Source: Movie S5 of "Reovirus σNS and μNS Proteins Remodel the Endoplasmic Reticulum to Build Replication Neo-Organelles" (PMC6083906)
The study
Reovirus replicates in the cytoplasm, in structures called viral inclusions. The authors use light and electron microscopy of infected cells, and expression of single viral proteins, to ask how inclusions are built and how they relate to the ER.

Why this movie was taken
It is the live-imaging experiment in a second cell line, following both the ER and a viral protein reporter. Human U-2 OS cells stably express mCherry-KDEL (red, ER marker). They were transfected with GFP fused to residues 1 to 230 of the reovirus µNS protein (green), a fragment that can localise to viral inclusions; cells without green may simply not be transfected. At 24 h after transfection, reovirus strain T1L was added at 10,000 PFU per cell. Single panel, red and green merged, laser scanning confocal (Zeiss LSM710). One frame every 30 min, from 9 to 18 h postinfection (19 frames). No clock or scale bar is printed; the scale is not stated.

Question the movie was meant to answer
During infection, do the ER and the distribution of the µNS reporter change, how and when, and how are the two signals placed relative to each other?

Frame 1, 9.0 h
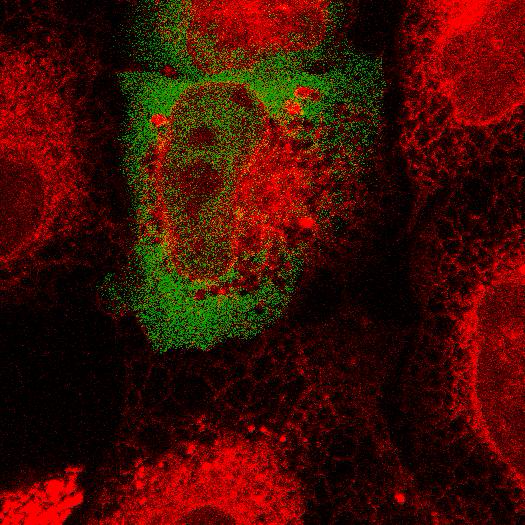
Reovirus builds its replication compartments, the viral inclusions, in the cytoplasm, and here they can be followed against the ER of human U-2 OS cells. The ER is one continuous membrane system: the nuclear envelope, dense membranes around the nucleus, and thinner tubules and sheets toward the cell edge, all sharing the lumen that mCherry-KDEL fills. In infected cells, full-length µNS is known to form the inclusion matrix and recruit other viral components. The GFP-µNS(1-230) fragment lacks the C-terminal region needed to assemble a matrix, so it should be a passenger, collecting only where viral µNS and its partners have built something to bind. The experiment asks whether it condenses, and whether the ER reorganises around it.

At 9 h the reporter is still dispersed. In the central transfected cell it fills the cytosol and enters the nucleus more weakly, sparing probable nucleoli, with no distinct foci; inclusions are absent, or too small or reporter-poor to detect. It is sparser where ER crowds beside the nucleus, probably because membranes and organelles occupy cytosolic volume. The ER still looks largely normal, with a nuclear rim and, in untransfected neighbours, a polygonal peripheral network. A few bright mCherry bodies could be ER aggregates or lysosomes holding acid-stable mCherry.

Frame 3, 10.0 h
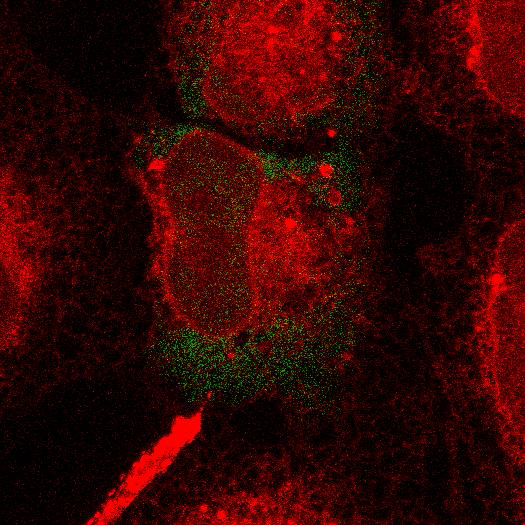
The reporter still finds no inclusion large enough to mark in either transfected cell. GFP-µNS(1-230) stays diffuse in the cytosol and more weakly in the nucleus, without stable foci, so a detectable viral µNS scaffold has probably not yet formed here. Its signal falls sharply within an hour in both cells, in the central cell to roughly a third in both nucleus and brightest cytosol, while mCherry-KDEL in the same cell dims only about 15%. A focus shift should dim both proteins, so GFP bleaching is the likelier cause; degradation this fast would be surprising for a GFP fusion, and blocked synthesis alone would not remove existing protein. The neighbours' ER network also fades, which bleaching or a small focal change could explain, so this is not evidence of ER loss.

The ER keeps its nuclear rim and dense juxtanuclear mass, which still holds little reporter. One mCherry body beside it now looks ring-like, suggesting a vacuole or lysosome, though its identity is unproven. The cells remain motile: the transfected pair shifts relative to its neighbours and a cleft opens between them, while a strongly mCherry-expressing neighbour extends a tapering, ER-filled process to the central cell's edge.

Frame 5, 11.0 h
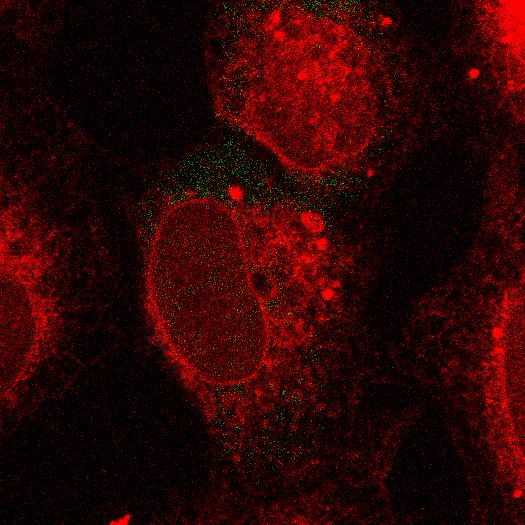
The central cell still shows no definite inclusion, but its ER and cytosol are mixing differently. At 10 h reporter-rich cytosol filled the lobe below the nucleus, with little ER. By 11 h patchy ER runs through that lobe and GFP-µNS(1-230) is confined to small gaps between membranes. ER extending along microtubules into this region could do this, as could a shifted focal plane, so I would not yet call it virus-driven. A few faint reporter flecks there might be early condensation on viral µNS, but they barely exceed the noise of the still-fading signal.

The juxtanuclear ER looks coarser and wraps a rounded, ER-free space against the nuclear envelope. This space holds little reporter, so a vacuole or lipid droplet is likelier than an inclusion. The nuclear envelope stays continuous as the nucleus loses its indentation, perhaps reflecting altered cell tension. The neighbour's ER-filled process retracts, losing contact by 10.5 h and almost leaving view by 11 h.

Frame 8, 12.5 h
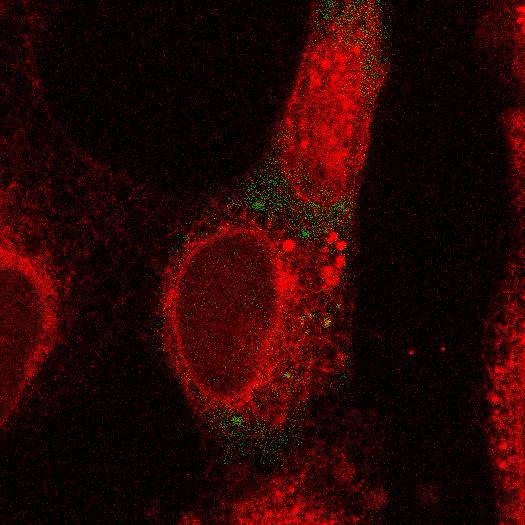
The reporter now appears to find something to bind. The first sign comes at 11.5 h, when one small, sharp GFP-µNS(1-230) focus among the ER where the nucleus meets the lower lobe stands well above anything earlier; a few weaker flecks lie near bright mCherry bodies at 12.0 h. By 12.5 h several small foci mark the central cell and where it meets the upper cell: some in ER-poor cytosol, others among the ER membranes beside the nucleus. Newly made viral µNS has probably formed scaffolds large enough to recruit the fragment, although reporter aggregation is possible. Nuclear reporter is already close to the level of untransfected nuclei and barely changes as foci form, so most of its loss came earlier and cannot be credited to capture by these foci.

The ER forms a broader perinuclear band, and the rounded ER-free space is gone from 11.5 h, so it was transient or left the focal plane. The lower lobe's tip is again reporter-rich and ER-poor, so its mixing at 11 h was not lasting. The cells are also giving up spread area: the central cell narrows and bare gaps around it widen from about a third to half of the field, gathering ER territory inward. The upper cell narrows abruptly after 12 h, concentrating its ER; contraction or partial detachment could explain this without ER synthesis.

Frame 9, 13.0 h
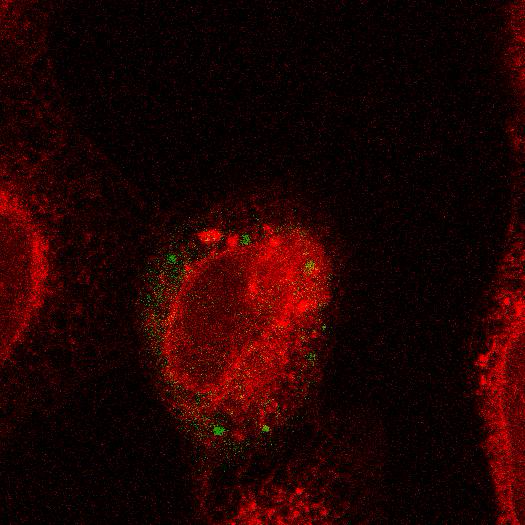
Viral inclusions are now probably established: GFP-µNS(1-230) marks about seven compact foci, rounder and better separated than at 12.5 h. The focus in the lower lobe appears to persist and sharpen, favouring binding to a growing viral µNS scaffold over noise, though reporter self-aggregation remains possible. Most foci lie in cytosol around the edge of the dense perinuclear ER, some close to its membranes; one overlaps the ER mass, perhaps lying among membranes or above or below them. Dispersed reporter remains along one side of the nucleus, so capture is incomplete.

The upper cell abruptly leaves its position, ending its junction with the central cell as a separate, elongated body. It may have detached, or lost its far anchorage and recoiled. A new dense ER mass pressing over the central nucleus on that side fits recoil and overlap, so this brightening, and even some foci, cannot be assigned confidently to the central cell or to virus-driven ER remodelling.

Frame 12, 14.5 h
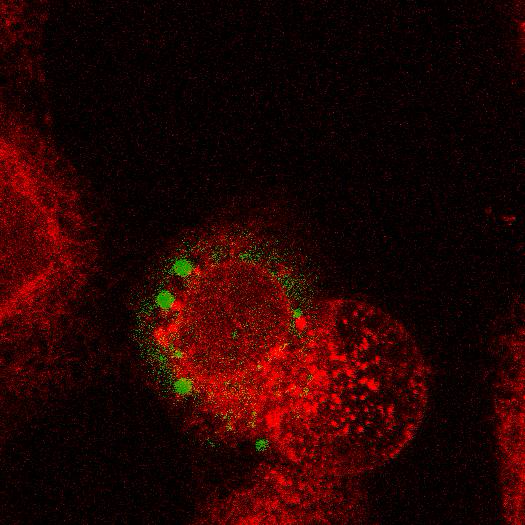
Viral inclusions are growing and maturing into round bodies. Two foci, one on each side of the nucleus, can be followed with reasonable confidence; each roughly doubles in width, and by 14.5 h there are three large inclusions plus several smaller ones. Continued capture of GFP-µNS(1-230) on accumulating viral µNS probably drives this. Fusion could contribute, but no merger is visible, and missing foci may have left the focal plane. Diffuse reporter remains around the nucleus, so capture is incomplete.

The large inclusions contain little mCherry-KDEL and sit at the border of the dense ER, two beside bright mCherry bodies. This suggests a matrix that excludes ER lumen while staying close to membranes, though confocal resolution cannot show contact. The ER mass over the nucleus disperses as the nucleus rounds, so it was not lasting remodelling.

Between 14.0 and 14.5 h, a smooth, swollen, reporter-negative body with punctate ER appears alongside, probably a neighbour's bleb or a rounding, injured cell with fragmented ER; viral cause is unproven.

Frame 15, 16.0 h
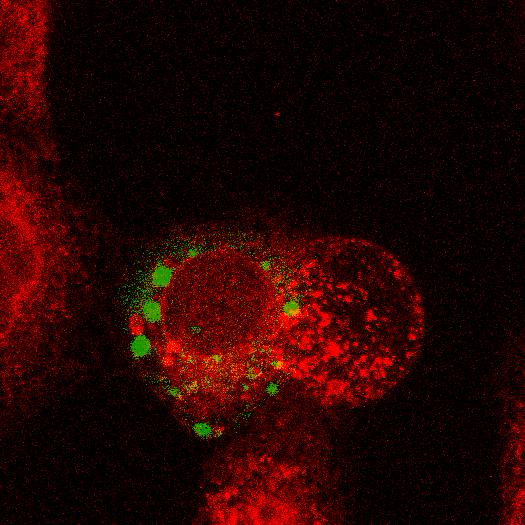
The central cell is now both enlarging existing inclusions and making visible new ones. Beside the nucleus, an inclusion that was a speck next to a bright mCherry body at 14.5 h roughly doubles in width by 16 h, while the largest inclusions widen only modestly. Many small GFP-µNS(1-230) foci appear within the juxtanuclear ER by 15.5 h, suggesting continued nucleation among membranes, although focus could have revealed some. Their overlap with mCherry-KDEL probably reflects close packing below confocal resolution, whereas larger inclusions still mostly exclude ER lumen. I see no clear fusion, and diffuse reporter persists, so binding remains incomplete.

The cell's ER keeps a continuous nuclear rim and a dense mass on one side as the cell becomes teardrop-shaped, with an inclusion at its tapered end. The swollen neighbouring body persists and shifts while its ER clumps coarsen. That makes a short-lived bleb less likely and a dying cell or large, persistent bleb likelier; viral injury is plausible, but infection there is unmarked.

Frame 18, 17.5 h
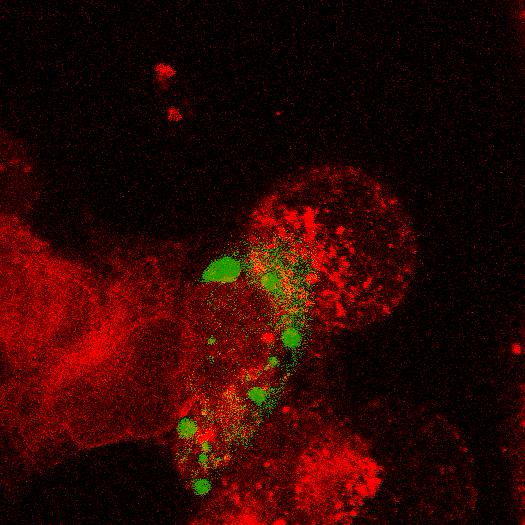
Viral inclusions now appear to enlarge partly by coalescing. Two large inclusions beside the nucleus are separate at 17.0 h, and by 17.5 h one much larger, teardrop-shaped inclusion lies there. Its cross-section equals their sum, about a quarter more than two spheres merging at constant volume would show, so it may also have gained material or flattened against the nucleus. Fusion of a deformable µNS matrix is the likeliest reading and the first good candidate here; live imaging elsewhere has seen small reovirus condensates merge with larger ones (PMC11621325). The contact itself falls between frames, so tight apposition, or loss of one from focus, remains possible. Fewer tiny foci are evident in the juxtanuclear ER than at 16 h, consistent with absorption or a focal shift. One small focus within the nuclear outline, faint since 14.5 h, is now distinct; it could lie in the nucleus or in cytoplasm just above or below it.

A reporter-negative neighbour spreads against or over the central cell, which elongates, so its faded nuclear rim there may reflect overlap and compression rather than envelope loss. Remaining diffuse reporter concentrates with patchy ER on the opposite side, while large inclusions still mostly exclude mCherry-KDEL.

The swollen body persists, its ER clumps gathering toward the central cell. A faint second bulge appears beside the lower neighbour, possibly similar injury; viral cause remains unproven.

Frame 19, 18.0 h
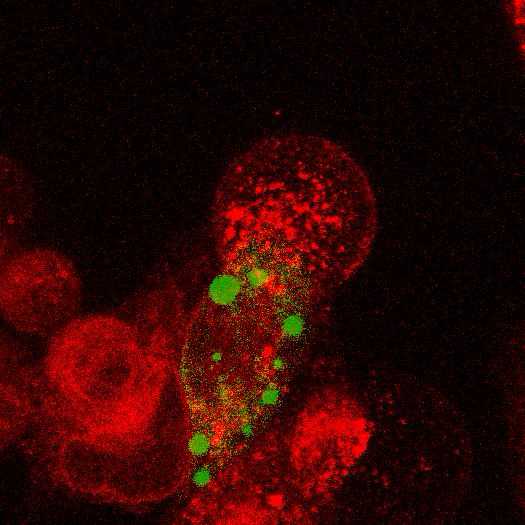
The merged inclusion now relaxes into a sphere. The teardrop seen at 17.5 h becomes round with about the same area, as surface tension would do to a deformable, fluid-like µNS matrix. This strengthens the fusion reading, though the contact itself was never seen. Other large inclusions persist at similar size around the nucleus and still mostly exclude mCherry-KDEL; one overlaps patchy ER. The focus within the nuclear outline persists, its depth still unknown. Two tiny foci near the tapered end are no longer seen there, through absorption, movement or focus. Diffuse GFP-µNS(1-230) remains, so capture is incomplete at 18 h.

The neighbour covers less of the central cell, re-exposing its edge and supporting overlap as the cause of the earlier fading, but it does not simply round up. Its nucleus still lies against the central cell, envelope continuous, bent into a crescent around a newly rounded body with a bright ER shell and dim core. That body is probably a second neighbour rounding against or into it, through injury, detachment or possibly mitosis; a cell-in-cell arrangement is only a guess. The intact envelope argues against mitosis in the crescent-nucleus cell. Another smooth rounded body lies nearby.

The swollen body shifts onto the central cell's end, but diffuse reporter stops near its base, favouring a separate cell. The second bulge now clearly contains ER puncta.

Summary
Reovirus builds its replication compartments by accumulating µNS and other viral components in cytoplasm crowded with ER. GFP-µNS(1-230) probably joins these scaffolds as a passenger, so its foci report inclusions once they are large enough to bind detectable reporter. From 9 to 11 h, the reporter is dispersed through the cytosol and, more weakly, the nucleus, and fades about threefold in the first hour, probably by bleaching. A first sharp focus appears at 11.5 h, several by 12.5 h, and compact ones by 13 h. Inclusions roughly double in width by 14.5 h, probably by capturing more protein, while additional small foci appear among ER membranes around 15.5–16 h. Between 17.0 and 17.5 h, two large inclusions are replaced by one teardrop of equal combined cross-section, which rounds by 18 h, as expected for fusion of a deformable matrix. The ER keeps a nuclear rim for most of the movie, but its territory shrinks as the cell contracts between 9 and 13 h, and it later becomes coarser and patchier. Several neighbours meanwhile swell, round or bleb.

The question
The movie answers this partly. The reporter's redistribution is clear: diffuse at 9 and 11 h, focal at 12.5–13 h, and in large round inclusions from 14.5 to 18 h. Placement is moderately clear: inclusions lie beside or among perinuclear ER, and most larger ones hold less mCherry-KDEL than their surroundings, often a third to a half less (14.5, 16, 18 h), though a few overlap ER. This does not rule out the ER membrane fragments that electron microscopy finds inside inclusions (PMC6466366). Confocal resolution cannot establish membrane contact. ER change is ambiguous. The central cell loses roughly 40–45% of its visible footprint by 13 h, much of it before foci are clear, and patchy ER follows; contraction, focal drift and cell overlap could contribute. Reovirus is known to thin, fragment and clump peripheral ER (PMC6466366), and an infected HeLa cell in this study gathers its ER into large bright bodies by about 8 h; no such wholesale clumping is seen here. Essentially one reporter-positive cell is followed, without a mock-infected or reporter-only control, so viral cause is not shown.

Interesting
1. Inclusions may be liquid-like. Apparent coalescence followed by rounding suggests surface tension acting on a mobile matrix, and live imaging elsewhere has recorded such mergers (PMC11621325). Confidence is moderate, because contact fell between frames. Fast three-dimensional imaging could capture fusion; photobleaching of tagged full-length µNS would test whether the matrix itself exchanges, since the reporter may exchange independently.

2. Inclusions grow without visibly draining the diffuse reporter. Nuclear reporter is nearly gone by 11 h, before most foci, and in-focus reporter then roughly doubles from 13 to 18 h, with diffuse cytosolic signal rising alongside inclusions while the nucleus stays dim until late. Continued synthesis could feed both; binding to unassembled viral partners or foci below resolution may hold the reporter in the cytoplasm. Confidence is low, because focus and cell thickness change. Bleach-corrected volume measurements, compared with GFP alone and with uninfected reporter-expressing cells, would test this. A small focus within the nuclear outline from 14.5 h also needs optical sections to place it.

3. Swollen bodies contain punctate ER. One persists from 14.5 h, and a second holds ER puncta by 18 h. Large blebs or swelling, dying cells with ER fragmentation are possible. Swelling is confidently seen, but its cause is not. A membrane marker, a death dye, viral antigen staining and mock-infected controls, with caspase or necroptosis inhibitors, would separate the explanations.

